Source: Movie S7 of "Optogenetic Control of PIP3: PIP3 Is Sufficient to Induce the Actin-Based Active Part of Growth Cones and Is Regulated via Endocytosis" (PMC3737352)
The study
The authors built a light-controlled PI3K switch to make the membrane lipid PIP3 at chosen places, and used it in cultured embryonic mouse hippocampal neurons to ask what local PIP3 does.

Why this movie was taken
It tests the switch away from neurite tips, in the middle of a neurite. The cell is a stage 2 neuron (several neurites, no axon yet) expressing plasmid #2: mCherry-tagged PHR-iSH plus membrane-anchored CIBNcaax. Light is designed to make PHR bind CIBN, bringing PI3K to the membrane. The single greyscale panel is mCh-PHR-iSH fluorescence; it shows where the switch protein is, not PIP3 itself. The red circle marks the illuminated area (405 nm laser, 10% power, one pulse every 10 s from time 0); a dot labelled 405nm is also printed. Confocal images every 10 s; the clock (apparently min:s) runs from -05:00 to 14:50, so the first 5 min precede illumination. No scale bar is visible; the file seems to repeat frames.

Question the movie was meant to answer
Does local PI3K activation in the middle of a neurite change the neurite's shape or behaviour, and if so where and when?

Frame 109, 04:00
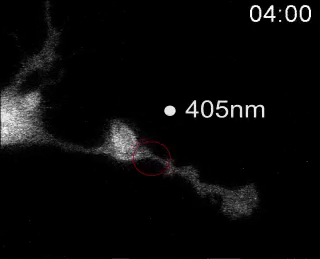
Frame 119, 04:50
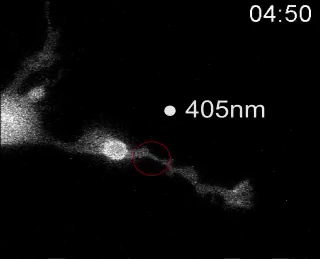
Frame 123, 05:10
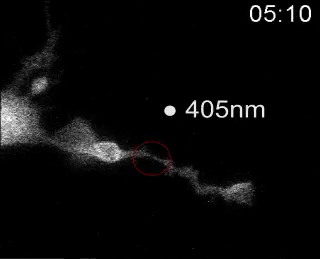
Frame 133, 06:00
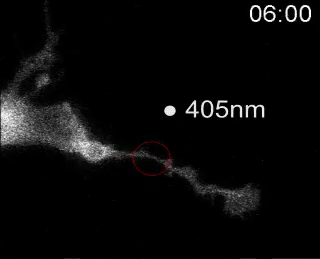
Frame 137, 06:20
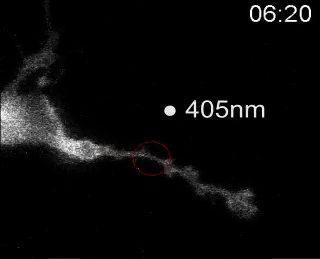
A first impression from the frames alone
The collapsing outgrowth becomes a body with a bright rim and dim centre that is carried into the soma. Seen: the retracted sheet rounds into a sphere by 04:40-04:50. Its centre then dims inside a bright mCh-PHR-iSH rim (05:10-06:20), partly fills, reappears, and reaches the neurite-soma junction by 08:30-09:00. Known: PIP3-rich ruffles can close into macropinosomes in many cells. Inference: the sheet may have folded and engulfed fluid, forming a large endocytic compartment that removes PIP3-rich membrane from the surface. This could link the end of the sheet to membrane retrieval and help explain why the site went quiet. The rim could be membrane-bound switch or cytoplasm squeezed around an organelle.

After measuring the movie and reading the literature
Collapsed neurite outgrowth becomes a hollow moving body
In one neuron, a sheet that formed where light switched on a growth signal collapsed into a ball with a dim centre that slid to the cell body, where a lasting dark spot then appeared; whether it is swallowed membrane and fluid was not tested.

What decides the matter could not be tested: there is no fluid dye, membrane marker, z-stack or inhibitor in this experiment. The case is one hollow body in one neuron.

What is seen is firm. The sheet raised under mid-neurite light folds at 3:30-3:40 with bright edges, shrinks to a ball by 4:40-4:50, and shows a dim centre in a bright rim. The centre is darker than all four sides in 27 of 27 time points, by 0.05-0.29; the best such dip in the soma before light was 0.041. Four points are weak, and the dip is about a fifth on average, so a domed body or an organelle could also give it. The body moves about 75 pixels to the soma in 220 s, roughly 3 um/min on a scale inferred from Fig 6B.

The first reader stopped at 9:00. Afterwards a round dark void lies in the soma corner to the end of the movie, with a closed dip of 0.32-0.55 in all ten frames sampled from 9:40; the maximum at that place up to 7:30 was 0.10. It is similar in width to the ring. But another dark spot already lay beside the ring at 8:00-8:30, where lamella had covered a notch, and identities are lost at 8:50-9:10. The void could come from either or both.

Repeats are thin. The second ball in this cell is not clearly hollow. Of five other movies, one, a Rab5a-labelled growth cone, shows a dark-centred ring; its border may be endosomal or displaced label, and the filter also gave weaker false hits there. Growth cones reporting PIP3 show solid vesicles. None repeats mid-neurite light.

The paper shows this cell as a retrograde wave in Fig 6B, and describes growth-cone vesicles as suggestive of macropinocytosis. The passages and figures read do not describe the hollow body or the soma void. The nearest paper opened reports bulk membrane retrieval by large vacuoles in growth cones. What is left as new is one mid-shaft example. Engulfment is the leading inference at about 45%; whole delivery to the soma is about 20%. That this silenced the lit site is untested: leaving it would do as well. Fluid dextran with fast z-stacks, in neurons with and without light, would decide whether ring and void are one endocytic compartment.

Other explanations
1. Retrograde growth-cone-like wave whose cytoplasm surrounds an excluded organelle, or whose domed shape gives a dim middle in one plane: ~30%. For: the paper calls it a wave; shallow, varying dip; solid second ball. Against: closed dip persists over 4 min. Needs z-stacks and organelle markers; not available.
2. Cup, fold or gap still open to the medium, with the soma void arising from the lamella-covered notch: ~20%. For: the dark spot beside the ring at 480-510 s. Against: the void becomes round, lies inside the soma and lasts about 5 min. Needs fluid dye; not available.
3. Swelling from light damage: ~4%. For: repeated 405 nm pulses, no light-only control. Against: neurite and growth cones stay active.
4. Noise, saturation or splice: ~1%; the null and frame checks speak against it.
Rim as membrane-bound switch versus displaced cytoplasm: cannot tell; the late soma void has no rim brighter than its surroundings.

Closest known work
Nearest opened: PMC3337222 (passages). Same: growth cones retrieve membrane in bulk, including large vacuoles that take up FM dye; central vacuoles are mostly stationary. Differs: growth cone not shaft, no PI3K switch, no hollow body followed to the soma in the passages read. It cites growth-cone macropinocytosis during collapse and repulsion (Kabayama; Kolpak), not opened.
Source PMC3737352 (passages): same cell, the wave, and PIP3 endocytosis in growth cones suggestive of macropinocytosis; does not describe the hollow body or soma void in what was read.
Abstract only, from searches: PMC8355319 (macropinosomes from colliding PI3K-rich ruffles), PMC8203412 (light-driven Rac1 premacropinosomes in macrophages), PMC4805541 and PMC5741660 (neuronal actin waves).
Left as new: one example of a mid-shaft wave becoming a hollow body that moves to the soma. The search was limited to 7 queries of open papers.

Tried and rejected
Unguided tracking of the ring drifted into black background. A minimum-intensity test for the soma void picked background. Summed intensity was contaminated by soma lamella and the printed dot. The ring filter in other movies hit labels in S6 and S8 and gave unverified or weak hits in S5 and S9. The second ball as an in-cell repeat failed: no clear hollow. An earlier wording compared the soma void's mean-ring dip with a weakest-quadrant null; it is now compared like with like, which lowers the values from 0.44-0.57 to 0.32-0.55.

